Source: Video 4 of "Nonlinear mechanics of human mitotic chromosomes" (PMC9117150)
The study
The authors isolate native mitotic chromosomes from human cells, hold single ones between two beads in a dual-trap optical tweezers set-up, and measure force and length as they are pulled. They also ask what the protein TOP2A does, using HCT116 cells in which it can be degraded by adding auxin.

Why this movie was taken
It belongs to the tests in which the salt around a held chromosome is changed. The chromosome is an HCT116 control (no auxin, so TOP2A is present). Its telomeres carry biotin and stick to streptavidin-coated beads 4.6 µm across, the large ringed discs. Single bright-field view; no fluorescent marker is shown. The chromosome is repeatedly extended and retracted: twice in 80 mM KCl, then with KCl alternated between 480 and 80 mM. The times of the buffer changes are not given. The first frame shows only one bead; the caption does not describe this stage. Printed clock in min:sec, 00:00 to 09:13. Scale bar 5 µm.

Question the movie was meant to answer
Does the salt concentration affect the chromosome's appearance, length or response to pulling, and if so, does any effect last?

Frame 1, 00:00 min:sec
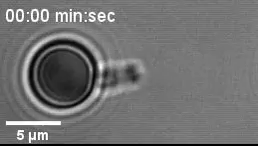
A single human mitotic chromosome hangs from one bead by biotinylated telomeric chromatin bound to streptavidin, with its far end free and therefore under no stretching load. It projects about 4 µm from the bead as a short, stiff-looking rod, dense enough to be seen unlabelled because packed DNA and protein refract light more than the buffer does. Two darker masses are separated by a paler zone; this could be uneven compaction or the centromeric region, but bright field alone cannot decide, and the two sister chromatids are not resolved.

From other work, such a chromosome is chromatin folded into loops by condensins, with TOP2A, present here, passing DNA strands through one another and contributing to the structure. Nucleosomes also attract each other, largely because histone tails and cations offset the negative charge of DNA. Raising KCl from 80 to 480 mM should screen those contacts and may loosen some bound proteins, so the chromatin would be expected to swell and soften. Returning to 80 mM then tests whether the loop network and its linkages survived, or whether something was permanently lost.

Pulling requires a second bead on the free telomeric end. None is visible yet, so this compact shape is the unloaded starting point; the salt at this stage is not stated.

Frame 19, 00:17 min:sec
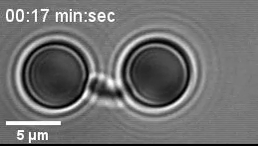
The chromosome's free end is being offered to a second bead so that biotin on its other telomeres can bind streptavidin there. The bead reaches the free end within about 3 s, then pushes on: between 00:02 and 00:08 the bead centres close from ~10.5 to ~7.4 µm, leaving less than 3 µm between the surfaces of the 4.6 µm beads. That is too little for the chromosome to lie straight, so it must have been squeezed lengthwise, tilted or buckled. When the bead backs off, the chromosome again bridges the gap by 00:11, so this brief push did not visibly collapse it; a loop network that springs back would explain that, but so would simple reorientation.

By 00:13-00:14 the chromosome lies obliquely, off the line joining the bead centres, and it stays so at 00:17, with the centres ~9.3 µm apart. A chromosome under strong tension would straighten onto that line, so it is probably slack, perhaps with the beads rotated in their traps. Contact at both ends suggests capture, but only pulling will prove it. Its darker look may reflect tilt or focus, so it is not evidence of compaction or a salt effect.

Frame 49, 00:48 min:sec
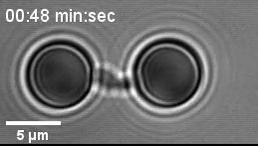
The chromosome now carries tension between the two beads, which shows that telomeres at its far end have bound the second bead. The beads first close by ~0.9 µm by 00:22, to ~8.5 µm between centres, and the chromosome tilts further from the line between them, as a slack, fairly stiff rod would. From 00:27 the second bead is drawn away, and for the first ~1 µm of added separation the first bead hardly moves while the chromosome swings toward the bead axis: slack is being taken up and the beads probably turn. Beyond ~9.5 µm the first bead begins to follow, and by 00:48 it has come ~0.5 µm after the second, with the centres at ~9.9 µm. A tethered network pulled taut would displace it from its trap in this way.

Exactly at 00:48 the chromosome pales in a single step of about a second, most clearly beside the first bead, while tension rises smoothly. So abrupt a change is unlike gradual thinning of stretched loops; the chromosome may have rolled or snapped into another orientation. Nothing here shows a salt effect.

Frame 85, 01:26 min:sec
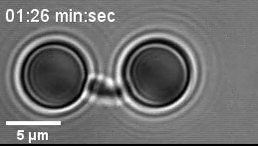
The chromosome is pulled hard for the first time and then released, still joined to both beads. From 00:48 to about 01:00 the second bead advances a further ~0.7 µm, yet the centres separate by only ~0.2 µm, to ~10.1 µm, because the taut chromosome drags the first bead along; its total displacement reaches ~1.0 µm. The second bead also falls behind its earlier steady pace, by about 0.7 µm. Opposite lags of the two beads are what one tether pulling on both would cause, so steering of a single trap is an unlikely explanation. Resistance climbs steeply over the last few tenths of a micrometre, which fits the stiffening under stretch reported for other mitotic chromosomes [PMC12246412, PMC13658011].

During retraction the first bead returns, nearly all the way by 01:20 at ~9.8 µm, and by 01:26 the centres are ~9.4 µm apart and the chromosome swings off their line as a slack rod. The network therefore springs back, with little loss over this range.

The chromatin stays pale throughout the peak and regains its darkness in one step at about 01:18, at a lower load than that at which it paled. This again suggests a change of orientation rather than density following tension. This is probably the first 80 mM cycle, the baseline for high salt.

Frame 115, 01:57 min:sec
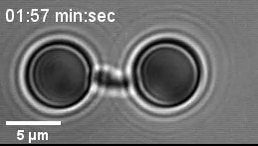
The chromosome completes its first relaxation and begins a second pull, with both telomeric attachments holding. The beads close by a further ~1 µm, to ~8.5 µm between centres by about 01:36, while the first bead stays at rest. The chromosome tilts steeply beside the second bead instead of folding up, as a stiff rod tethered at its ends would. The beads then separate by ~1.4 µm by 01:57, and it swings back close to the line between their centres.

From about 01:47 the first bead is drawn toward the second, reaching ~0.4 µm by 01:57 at ~9.9 µm between centres. The chromosome thus becomes taut within less than 0.1 µm of where it did in the first pull and resists as steeply. One full stretch has left its length and stiffness almost unchanged, as expected of loops and linkages that deform elastically.

The chromatin near the first bead stays dark, although separation and first-bead displacement nearly match those at which it was pale before. Its paleness is therefore not set by stretch; orientation or focus explains it better. This is probably the second 80 mM cycle; no salt effect is evident.

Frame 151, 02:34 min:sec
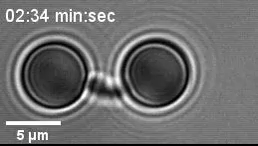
The chromosome repeats its full loading and release. As the second bead advances ~0.8 µm from 01:57 to 02:09, the first is drawn a further ~0.6 µm after it, to ~1.0 µm from rest, while their centres separate by only ~0.2 µm, to ~10.2 µm. The second bead again lags behind its steady pace, so tension is probably holding both beads back from their traps. This peak matches that of the first pull in displacement and separation. During retraction the first bead moves back to rest by 02:34, as the centres close to ~9.3 µm and the chromosome tilts away from their line, intact and held at both ends.

The chromatin keeps its full darkness while the first bead is displaced by up to ~0.9 µm, pales in one step at about 02:07, and darkens in one step at about 02:25, when displacement has fallen to ~0.3 µm. Similar loads therefore go with both appearances, so paling does not measure thinning; the chromosome more probably flips between two orientations as it is pulled and released.

Two nearly identical cycles make a firm baseline, probably in 80 mM KCl: repeated stretching alone leaves no marked lasting change here.

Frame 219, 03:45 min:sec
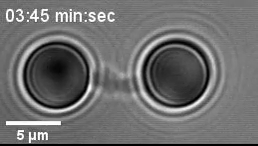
The chromosome loses much of its optical density while slack, as expected when chromatin swells in high salt, so the buffer has probably gone from 80 to 480 mM KCl. It fades from about 02:59 to 03:06 with bead centres steady at ~8.5 µm, so stretching cannot explain this. The rings of both beads shrink slightly over the same seconds, as in a more refractive buffer, which supports an exchange of solution; a small focus shift could also contribute. A dark mark appears inside the first bead within one second at the start and stays, so it is separate from the chromatin's response. Screening of nucleosome-nucleosome contacts would loosen packing within the loops. The usual isolation buffer for such experiments also contains polyamines [PMC13658011], whose hold on DNA extra KCl would weaken; protein loss is possible.

After 03:21 the chromosome is pulled to ~11.0 µm between centres, nearly 1 µm beyond the earlier peaks, yet the first bead has followed by only ~0.2 µm, against ~1.0 µm before. It starts to follow beyond ~10.6 µm rather than ~9.4 µm. At the same small displacement the chromosome spans ~1.3 µm more, about a quarter of its length, so it has lengthened. It still bridges the gap as a faint band, so the linkages that carry load survive. Reversibility is untested.

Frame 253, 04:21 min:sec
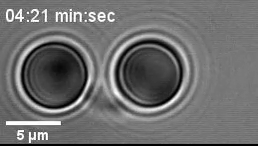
The swollen chromosome passes the peak of its pull and unloads, still held at both ends. Bead centres reach ~11.3 µm by 03:52, drawing the first bead another ~0.2 µm toward the second, ~0.4 µm in all. They then close to ~10.1 µm by 04:09 and ~8.8 µm by 04:21. The first bead recoils ~0.4 µm, nearly all of it before 04:09, then stays put. Little load therefore remains at ~10.1 µm, a separation that displaced it by ~0.9-1.0 µm before the paling.

The chromosome is both longer and softer. Compared at the same first-bead displacement, and so at roughly the same load, it spans ~1.3 µm more, and each extra micrometre of separation moves the bead only about half to two-thirds as far as in the baseline pulls. The second bead's lag keeps the same proportion to the first bead's displacement, so a change in trap strength is an unlikely cause. Weaker contacts between nucleosomes would give both effects, with condensin linkages probably still carrying the pull.

During retraction the pale, blurred band swings off the line between bead centres rather than visibly crumpling, so a connected network probably still resists bending. Its end near the second bead darkens by 04:14-04:21, probably through relaxation or tilt; this falls short of showing recompaction.

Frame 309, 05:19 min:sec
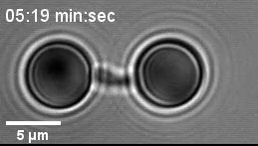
The chromatin recompacts while slack, so the buffer has probably returned from 480 to 80 mM KCl. The chromosome is a faint smear until about 04:38, then darkens and sharpens up to about 04:48, with bead centres steady at ~8.5 µm, so relaxation cannot explain this. The rings of both beads grow back during the change, as expected when the buffer becomes less refractive, and they are half restored about 3 s before the chromatin is. So refilling of the surroundings probably leads and the chromatin follows: with less screening, nucleosomes attract one another again and draw the loops together. Such quick recovery makes large-scale protein loss an unlikely main cause of the paling. The slack chromosome is still somewhat less contrasted than before high salt, so recovery may be incomplete, or its tilt may differ.

The chromosome is then pulled to ~10.1 µm between centres. It first swings toward the bead axis with little load; between 05:10 and 05:19 the first bead follows, reaching ~0.4 µm. In high salt it had not moved at this separation, but in the baseline pulls it had already moved ~0.9-1.0 µm. Stiffness has largely returned, yet the chromosome spans ~0.2 µm more than it did at the same displacement. It is probably slightly longer, through lost contacts, a rearranged network or slipping attachments.

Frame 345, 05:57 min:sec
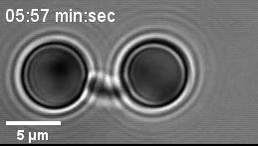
The recompacted chromosome takes real load and then releases it, so much of its resistance to stretch has returned along with its density. The second bead advances ~0.7 µm up to about 05:30 and draws the first ~0.4 µm after it, to ~0.8 µm from rest, while the centres separate by ~0.3 µm, to ~10.4 µm. During retraction the first bead recoils by the same ~0.8 µm, against ~0.4 µm from a peak of ~11.3 µm when pale. Nearly all the recoil is over by 05:50, at ~10 µm. The centres then close to ~9.2 µm and the chromosome mainly tilts, as a slack rod would, dark, sharp-edged and attached at both ends.

Recovery is not complete. A first-bead displacement of ~0.8 µm now needs ~10.4 µm between centres, against ~10.1 µm in both pulls before high salt, and near the peak each added micrometre moves the bead only about half to two-thirds as far. The two earlier pulls agreed to within 0.1 µm, so this shift is larger than repeated stretching alone had caused. Swelling therefore probably loosened mostly reversible nucleosome contacts on a surviving loop network, but left the chromosome slightly longer and softer. Lost protein, slipped linkages or a shifted bead attachment could each explain it.

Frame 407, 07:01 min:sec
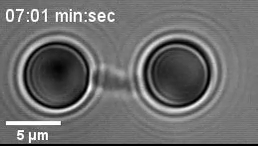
The chromosome swells for a second time, so the buffer has probably returned from 80 to 480 mM KCl. Retraction first slackens it, with bead centres closing from ~9.2 to ~8.5 µm by about 06:04, and it tilts steeply while dark and sharp-edged; its slack contrast now equals that before any high salt. From 06:19 the chromatin pales and its edges blur, most of the change taking about 5 s, at unchanged separation, so stretch cannot be the cause. The rings of both beads shrink in step with it, as they did at the first swelling. The fading thus keeps pace with the arrival of a more refractive buffer, and renewed screening of nucleosome contacts probably loosens the loops about as fast as the salt arrives.

The pull that follows separates the centres to ~11.1 µm by 07:01. The first bead hardly moves until ~10.6 µm and has then followed by only ~0.2 µm, much as in the first high-salt pull and far short of the ~0.8 µm reached near 10.4 µm in the preceding 80 mM cycle. Lengthening and softening recur, so the main response to salt is repeatable. The chromosome does span ~0.1 µm more than in the first high-salt pull at the same displacement, a small drift on top. The pale chromosome still bridges both beads, so its load-bearing linkages persist.

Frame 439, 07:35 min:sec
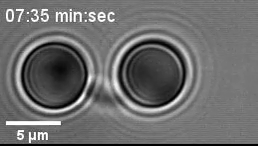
The swollen chromosome reaches the peak of its second high-salt pull, then unloads with both telomeric attachments holding. Bead centres separate to ~11.3 µm by 07:06, drawing the first bead another ~0.2 µm toward the second, ~0.4 µm in all. They then close to ~10.3 µm by 07:24 and ~9.0 µm by 07:35. The first bead recoils ~0.4 µm, nearly all by 07:24, then stays put, so the chromosome is already slack at a separation that would stretch it firmly when compact.

This recoil is about half that of the recompacted chromosome, from a peak ~0.9 µm longer, and its slope against separation is close to that of the first high-salt unloading. The chromatin is again longer and softer by similar amounts, which favours reversible loosening of nucleosome contacts. Breakage of the loop network cannot be a large part of the response, although the ~0.1 µm greater span than in the first high-salt pull leaves room for slow yielding.

While slackening, the pale band swings off the bead axis without visibly crumpling. Its end near the second bead darkens after 07:24, as during the earlier retraction, but its edges stay blurred, so this is probably relaxation or tilt rather than recompaction.

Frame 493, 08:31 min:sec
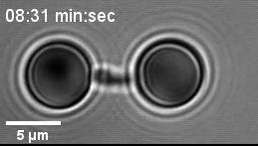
The chromosome recompacts for the second time while slack, so the buffer has probably gone back from 480 to 80 mM KCl. Bead centres close to ~8.5 µm by about 07:40, and the chromatin is still faint and blurred at 07:53. It then darkens and sharpens, mostly within about 6 s and fully by 08:03, at unchanged separation, so stretch does not explain it. The rings of both beads grow back at the same time and are again slightly ahead of the chromatin, by about 2 s, which fits a buffer exchange that the loops follow. Nucleosomes probably attract one another again once screening falls. This time the slack chromosome regains all of its original contrast, so most of the material responsible must still be present.

The pull that follows, from about 08:11, first swings the chromosome toward the bead axis, with little shift of the first bead until ~9.7 µm. By 08:31, as the centres reach ~10.2 µm, that bead has followed by ~0.4 µm, unlike in high salt, where it barely moved at this separation. Stiffness is returning much as in the first recovery. At the same displacement, though, the centres are ~0.1 µm further apart than in that recovery and ~0.3 µm further than in the original pulls, so a small lengthening persists and has grown.

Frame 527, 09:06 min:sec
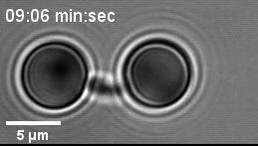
The recompacted chromosome carries a full load for the second time, then lets it go, so most of its resistance to stretching has recovered along with its density. Up to about 08:42 the second bead advances ~0.7 µm and draws the first ~0.4 µm after it, to ~0.8 µm from rest, while the centres separate to ~10.5 µm. During retraction the first bead recoils ~0.8 µm, most of it between 08:42 and 09:00, and by 09:06 the centres are ~9.5 µm apart. This recoil is about twice that seen in high salt, from a shorter peak.

The recovery leaves a residue. To displace the first bead by ~0.6 µm now takes ~10.4 µm between centres, against ~10.3 µm in the first recovery and ~10.0 µm in both original pulls. The steepness near the peak is like that of the first recovery, about half that of the original. So most of the lasting softening came with the first high-salt round, and the second mainly added a little length. Nucleosome contacts probably re-form each time on a largely intact loop network, in which some linkages or attachments have yielded; repeated pulling may share the blame.

As load falls, the chromosome tilts off the bead axis like a stiff rod, still dark, sharp-edged and attached at both ends.

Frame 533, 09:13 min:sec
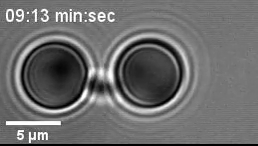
The chromosome goes fully slack and the movie ends with it compact, attached at both ends and apparently unbroken. The second bead closes steadily by ~0.75 µm, bringing the centres to ~8.7 µm, while the first bead stays still. The chromosome therefore transmits no detectable pull or push. It stays off the bead axis, dark and sharp-edged, as its visible span shortens. Bead rotation probably absorbs much of the closure, but the bead rings hide its ends, so slight bending or compression is possible.

Across the movie, high salt twice made the chromatin pale, blurred, longer and softer, and each effect largely reversed within about 10 s in what was probably 80 mM KCl. This fits reversible nucleosome contacts stiffening a loop network that condensins, perhaps with TOP2A, keep connected; neither protein's role is tested here. The reversal is not perfect: at matched pull the chromosome ends ~0.3-0.4 µm longer than in its original two cycles. Repeated pulling or shifted bead attachments may share in that with salt.

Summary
A mitotic chromosome is chromatin folded into loops; condensins, probably with TOP2A, keep the loops connected, while nucleosome attractions pack them. This one starts unloaded on one bead (00:00) and binds a second by about 00:17. Two pulls, probably in 80 mM KCl, are nearly identical: at ~10.1-10.2 µm between bead centres (01:00, 02:09) the taut chromosome drags the first bead ~1.0 µm, and on release it tilts like a slack rod.

From 02:59 to about 03:06 it pales and blurs without added stretch, probably in 480 mM KCl. Pulled to ~11.3 µm (03:52), it moves the first bead only ~0.4 µm. It recompacts between 04:39 and 04:48 and takes load again (~0.8 µm at ~10.4 µm, 05:30). The sequence repeats: swelling from 06:19, a compliant pull peaking at 07:06, recompaction from 07:53 to 08:03 and a firm pull at 08:42. It ends slack, compact and held at both ends (09:13). Salt therefore probably weakens nucleosome contacts while the load-bearing connections survive.

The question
The movie answers most of it. Appearance: at ~8.5 µm separation the slack chromatin twice pales and twice darkens. Length and stiffness: at the same first-bead displacement (~0.2 µm) the centres are ~9.75 µm apart at first, ~11.1 µm in high salt; taking off the bead diameter, the chromosome is about a quarter longer. Its resistance to further stretch at that load is also about half to two-thirds of the original. In every pull the second bead lags in proportion to the first bead's displacement, so tension, not trap steering, probably moves them. Lasting effect: most recovers, but at ~0.6 µm displacement the separation is ~10.0 µm before high salt, ~10.3 µm after one round and ~10.4 µm after two, and the final stiffening is less steep. The two baseline pulls differed by less than 0.1 µm. Absolute forces are not shown, and salt assignments are inferred, although the rings of both beads change with each switch, as in a buffer of different refractive index.

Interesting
1. Chromatin fades as fast as the bead rings report new buffer, but recompacts about 2-3 s after them. Loosening may simply follow the salt, while re-forming contacts takes longer, without ATP-driven rebuilding. I am moderately sure; the one-second frames are coarse. Time fluorescent dye arrival against density.

2. The chromosome remembers high salt: it stays ~0.3-0.4 µm longer and its peak stiffness roughly halves after the first round. Lost protein, yielding linkages or slipping attachments could do this. Confidence is moderate, because the swollen chromosome was also stretched further. In the paper's Supplementary Video 3, a U2OS chromosome pulled repeatedly shifts by ~0.25 µm after its first pull and ~0.05 µm per later pull, so stretching alone contributes. Expose it to salt without pulling, and measure retained TOP2A, condensin and histones.

3. The swollen chromosome swings off the bead axis rather than visibly crumpling (04:21, 07:35). A connected network may preserve bending stiffness despite weakened nucleosome contacts. Confidence is low to moderate because the band is faint and partly hidden. Label DNA, measure bending in both salts, and repeat after condensin or TOP2A degradation.

